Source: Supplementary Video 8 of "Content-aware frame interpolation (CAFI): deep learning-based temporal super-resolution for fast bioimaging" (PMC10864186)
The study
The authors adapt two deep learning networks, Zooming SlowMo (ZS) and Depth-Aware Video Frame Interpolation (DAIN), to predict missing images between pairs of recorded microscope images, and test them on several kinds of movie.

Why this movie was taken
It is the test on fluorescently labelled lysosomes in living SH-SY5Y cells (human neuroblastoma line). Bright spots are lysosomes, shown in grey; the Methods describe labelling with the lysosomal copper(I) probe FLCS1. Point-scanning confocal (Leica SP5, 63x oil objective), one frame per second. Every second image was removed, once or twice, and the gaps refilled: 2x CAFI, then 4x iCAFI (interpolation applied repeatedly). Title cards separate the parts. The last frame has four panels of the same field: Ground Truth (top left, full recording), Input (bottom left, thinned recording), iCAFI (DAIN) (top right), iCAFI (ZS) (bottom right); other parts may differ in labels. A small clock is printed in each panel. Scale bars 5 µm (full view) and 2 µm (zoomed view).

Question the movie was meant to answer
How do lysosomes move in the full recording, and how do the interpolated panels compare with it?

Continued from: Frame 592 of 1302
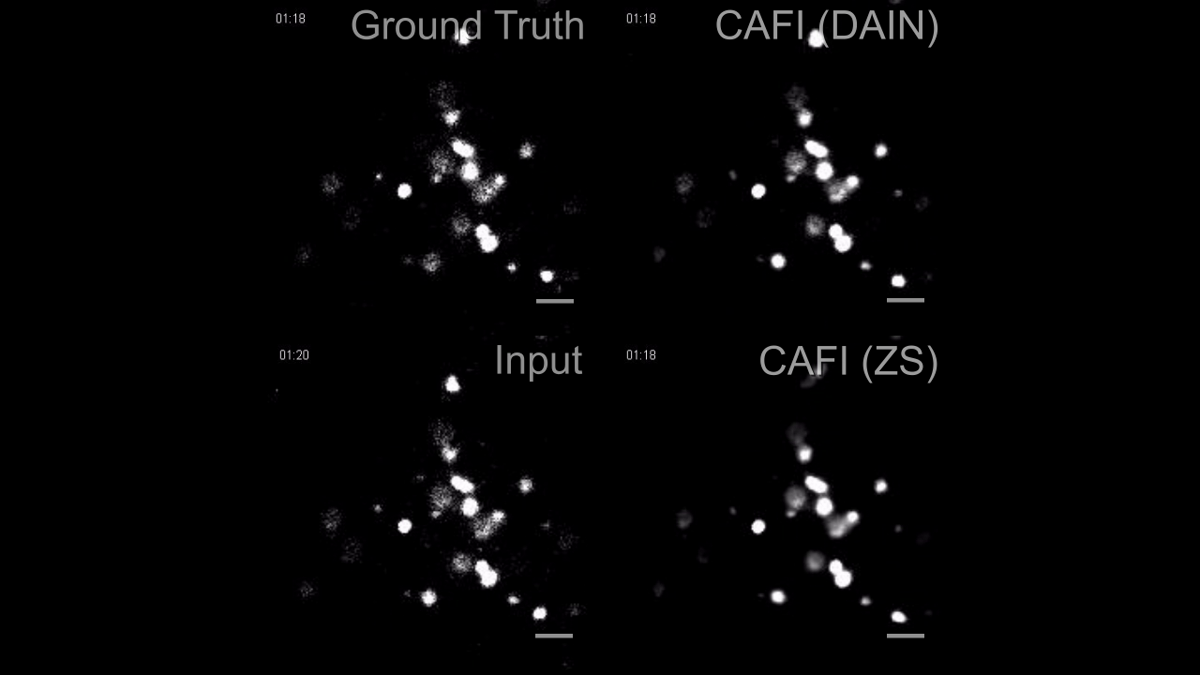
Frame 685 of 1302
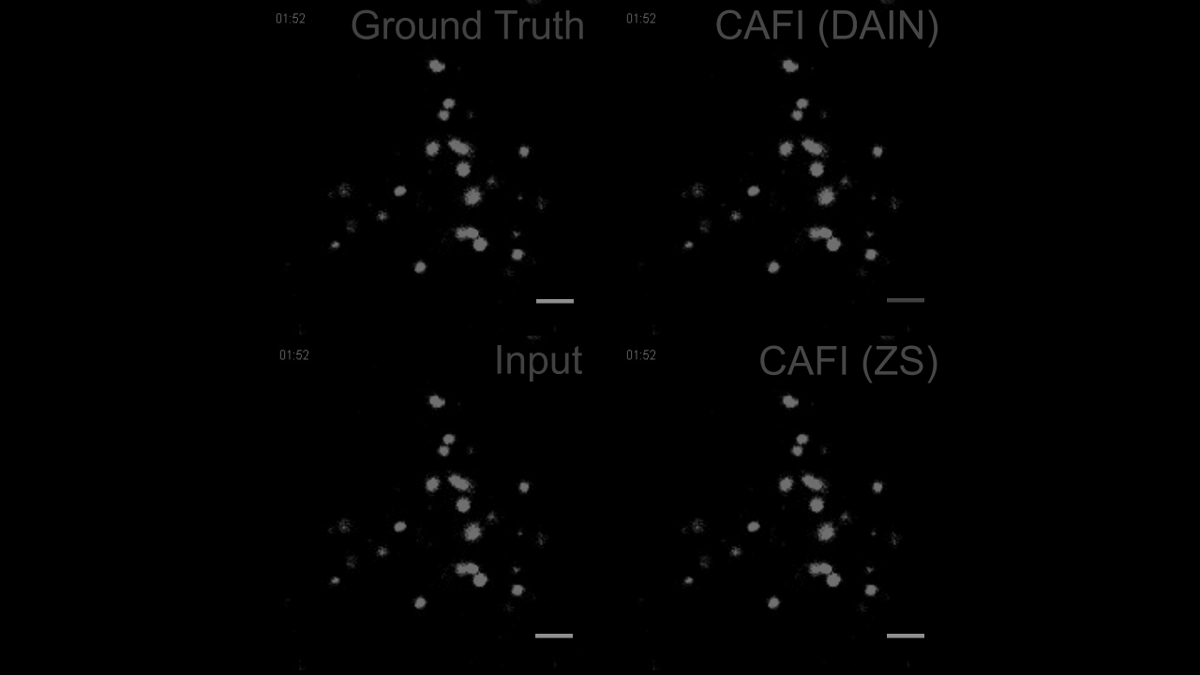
The cluster lysosomes hold their arrangement, but several organelles near or inside it turn from dim and mottled to compact and bright: the outer one dimmed since 01:06 by 01:24, the upper one by 01:36 and two others more fully by 01:46. The staggered timing and the change from diffuse to sharp favour movement up into the focal plane over copper loading, and bleaching cannot brighten them. The lower one also closes up against its bright neighbour by 01:52, a contact without shown fusion.

The top lysosome finishes its inward run by about 01:26 (roughly 0.3 µm/s), then wavers back and forth by up to 0.8 µm, as if its motors had released or it had been caught by a tether. It looks two-lobed at 01:36 and again at the end, so it is probably a pair that travelled together rather than one fused organelle. The lower outer lysosome instead creeps about 2 µm toward the cluster over 34 s, too slow for an uninterrupted motor run and probably crowded or intermittent transport.

At interpolated 01:46, both networks keep these slow bodies, but apparently weaken a small lysosome below the creeping one. The final dimming is the clip fading out, not lost probe.

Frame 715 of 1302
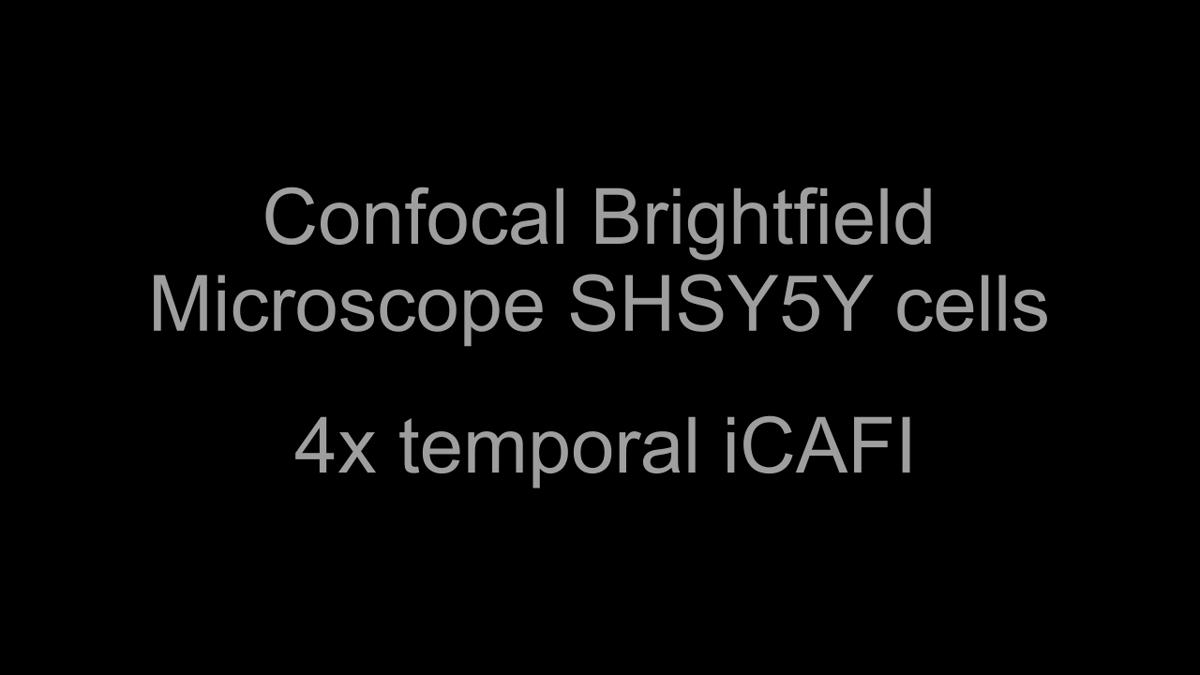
No lysosome is in view: this title card ends the 2x part and opens the 4x part, so it adds no evidence about transport or contact. Its word "Brightfield" does not fit the bright lysosomes on a dark background seen so far, which match the fluorescent probe described.

The harder test matters because of the time scales these lysosomes have already shown. The 2x recording stepped by about 2 s and its Input by 4 s. If the 4x part uses every image of the stated one-per-second recording and keeps one in four, its inputs will again be about 4 s apart, but three images rather than one must be filled in each gap. The cluster's shared drift, roughly 0.5 µm over 20 s, would be small across such a gap. By contrast, the start-and-stop run that covered about 3 µm in 4 s, the contact that parted within 2 s and the brief dimming at 01:18 could each fall largely between inputs. The networks would then see only the end states, so iCAFI will probably keep tethered lysosomes but lose pauses, reversals and brief contacts.

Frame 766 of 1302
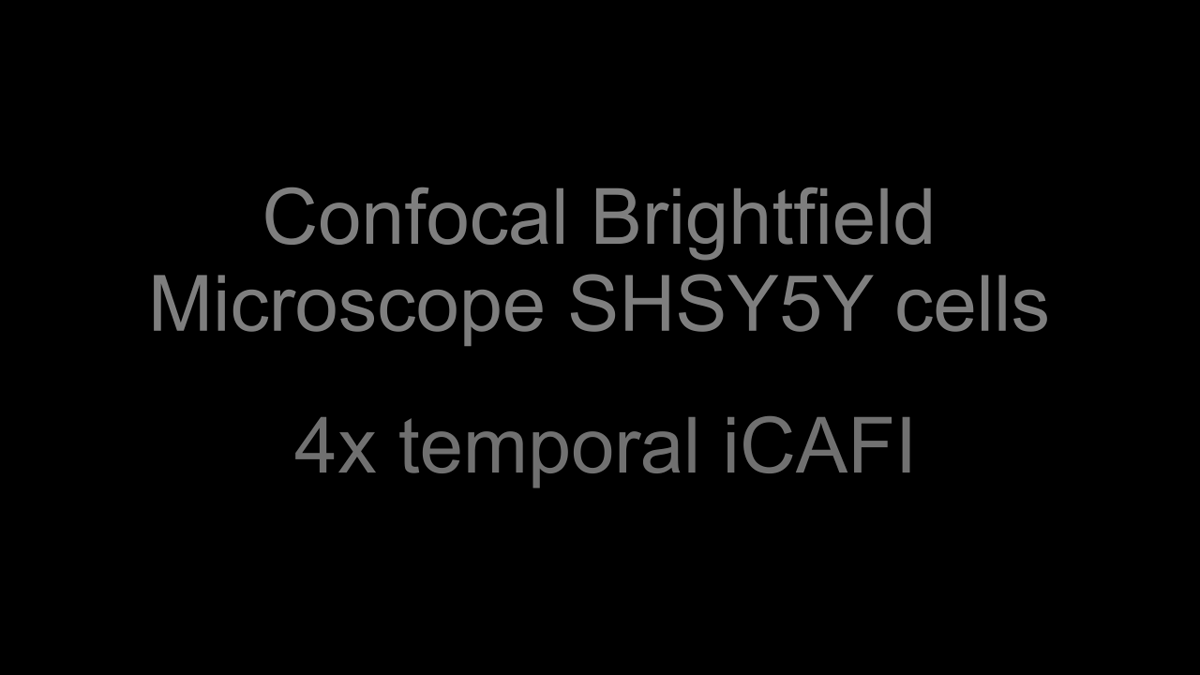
No SH-SY5Y lysosome is visible in this interval: the 4x title card only brightens and then fades, so it adds nothing about transport, contact or copper, and the dimming says nothing about the probe.

If the same recording is replayed, as seems likely, the lysosome runs and contacts already followed in the full recording can serve as known answers for the repeated interpolation. The most telling would be lysosomes that change state more than once between inputs, because a smooth path between two end positions cannot reveal a motor engaging, releasing and pausing.

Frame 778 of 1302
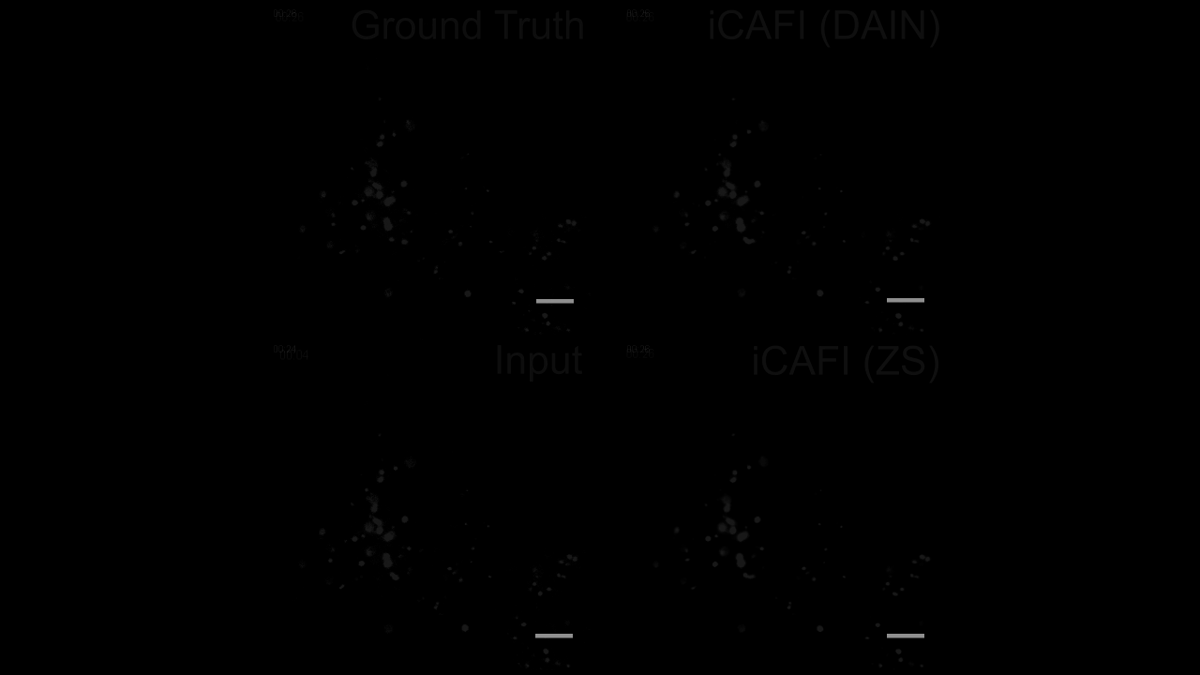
The SH-SY5Y lysosomes reappear in the same arrangement as in the 2x part, with a dense cluster of large organelles, scattered small ones and a looser second group. This supports the idea that the same cells are being replayed, so the runs and contacts already followed can be used to check the repeated interpolation. The fade-in makes absolute brightness uninformative about copper or probe loading.

Ground Truth reads 00:26 and the Input 00:24, although overprinted digits make the Input clock hard to read. Both networks keep the large clustered lysosomes and the isolated ones below them close to Ground Truth, as expected for organelles held by crowding or tethers. They fail at the small pair below the cluster. The Input still shows the two touching, whereas Ground Truth shows them about 1.8 µm apart, and both networks draw one curved, continuous body. Two lysosomes ending a contact could thus be misread as a fused organelle or a tubule. Some faint bodies around the cluster also look weaker or smoother in both, probably because weak, mottled signal offers little to match between inputs.

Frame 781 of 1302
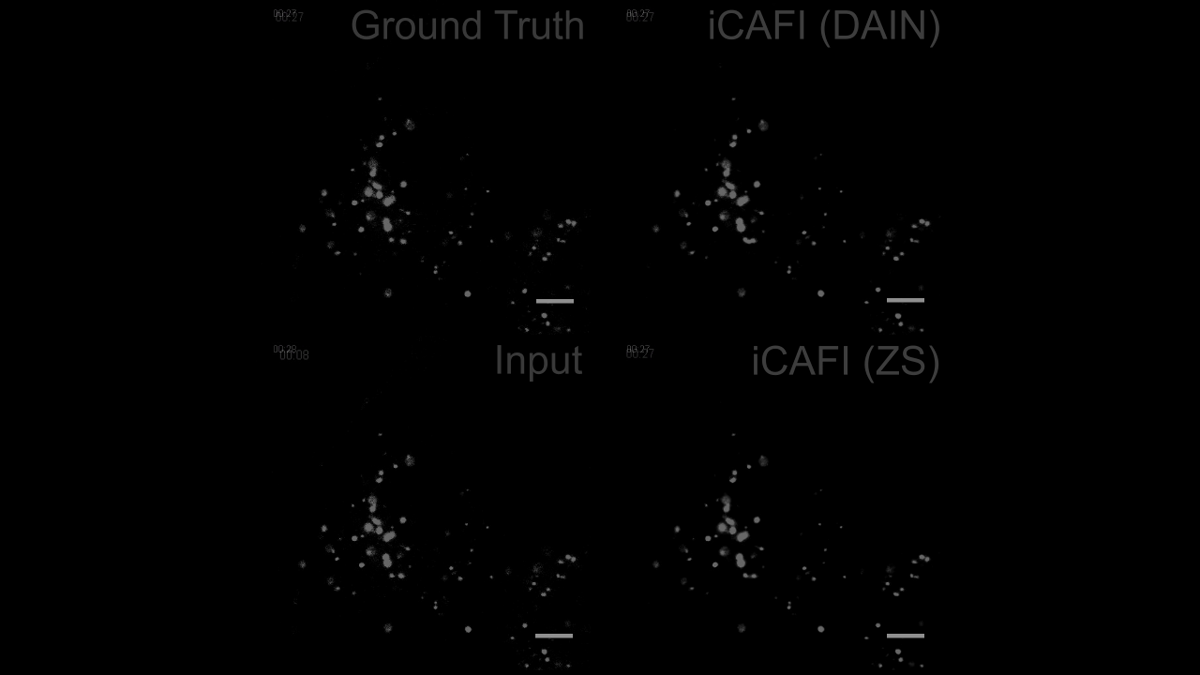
The SH-SY5Y lysosomes hold nearly still over this one-second step: cluster members keep their spacing and the second group keeps its layout, as expected if crowding or tethers confine most of them. The brightening is the clip fading in, so it does not report copper or probe uptake.

Below the cluster, the two small lysosomes stay parted in Ground Truth at 00:27, about 1.6 µm apart, and the Input, now at 00:28, also shows two. Their contact had therefore ended before 00:26, within about two seconds of the touching input at 00:24. DAIN still joins them into one curved body, which could be misread as fusion or a tubule, whereas ZS now shows two bodies with a faint bridge. Probably both networks blend the touching and parted end states across the gap.

The Input clock goes from 00:24 to 00:28 while the full recording advances from 00:26 to 00:27, so the 4x gap appears to be about 4 s; a second, overprinted Input clock reading 00:08 does not fit the images.

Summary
Lysosomes in SH-SY5Y cells digest delivered material and handle metals such as copper. Their positions probably reflect a balance between microtubule motors and restraint by crowding or tethers; neither machinery is labelled here.

In the full view, most lysosomes stay in a dense cluster beside a dark oval, probably the nucleus, or in a looser second group. A few break away: two dim ones run about 3 µm side by side near 00:08–00:10, one moves about 3 µm to the cluster between 01:16 and 01:26, and another leaves the docked pair, covering about 4.5 µm by 01:42 while a faint one passes it the other way. Both groups lose signal in parallel, as bleaching would cause.

The zoomed view magnifies the same cluster and times. Large lysosomes hold still or drift together, while a small one runs about 3 µm between 00:16 and 00:20 and then nearly stops. Contacts form and part within seconds; fusion is never established.

The 4x part replays the same recording with every one-second image, while the 2x part shows every second one. The clocks of the full recording agree, so the 2x speeds stand. Inputs are about 4 s apart in both.

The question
In the full recording, lysosomes alternate between confinement and short, motor-like runs, with small or dim ones moving most (frames 397–592); in one-second images, single steps reach about 1 µm. Both networks reproduce slow lysosomes and the cluster's layout well. They fail when something changes between inputs: DAIN leaves ghosts or splits a body (frames 436, 481), and ZS smears or omits it (frame 538, where the rod is lost). DAIN placed several runners better, yet whole-image agreement with Ground Truth is slightly higher for ZS (about 0.93 for both in the 2x zoom), probably because sharp ghosts cost more than blur.

The same errors appear at 4x. At 00:26 both join two parted lysosomes (frame 778); at 01:39 DAIN draws the outward runner twice and ZS puts it near its next position. Both miss the dimming that lasts from 01:17 to 01:19.

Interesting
First, cluster lysosomes drift about 0.5 µm together while others barely move or shift oppositely (frames 481–592). This could mean a shared cytoskeletal or ER framework; ER tethers are known to restrict such organelles in other cells [PMC8316374]. I am moderately confident of the coupling, not of its cause. Co-imaging microtubules and ER, then applying nocodazole or latrunculin, would test it.

Second, touching lysosomes often separate within seconds (frames 436, 481). Two at the top edge looked like one oval from 00:40 to 01:00 but showed two lobes at 01:06–01:10 and after 01:34, so they probably stayed a pair and travelled together. Brief contacts could be chance collisions, tethering or kiss-and-run exchange. Separation is fairly certain, exchange is speculative. Fast volumetric imaging of lysosomes loaded with two dextran colours would reveal mixing or fusion.

Third, lysosomes switch between dim, broad, mottled and compact, bright; one recovers within about 3 s and another dims in place at 01:06 and sharpens at 01:24 (frames 592, 685). Movement in depth is likeliest; a copper or probe change is possible but weakly supported. Imaging z-stacks of FLCS1 beside a copper-insensitive lysosomal marker, with copper chelation, would separate them.

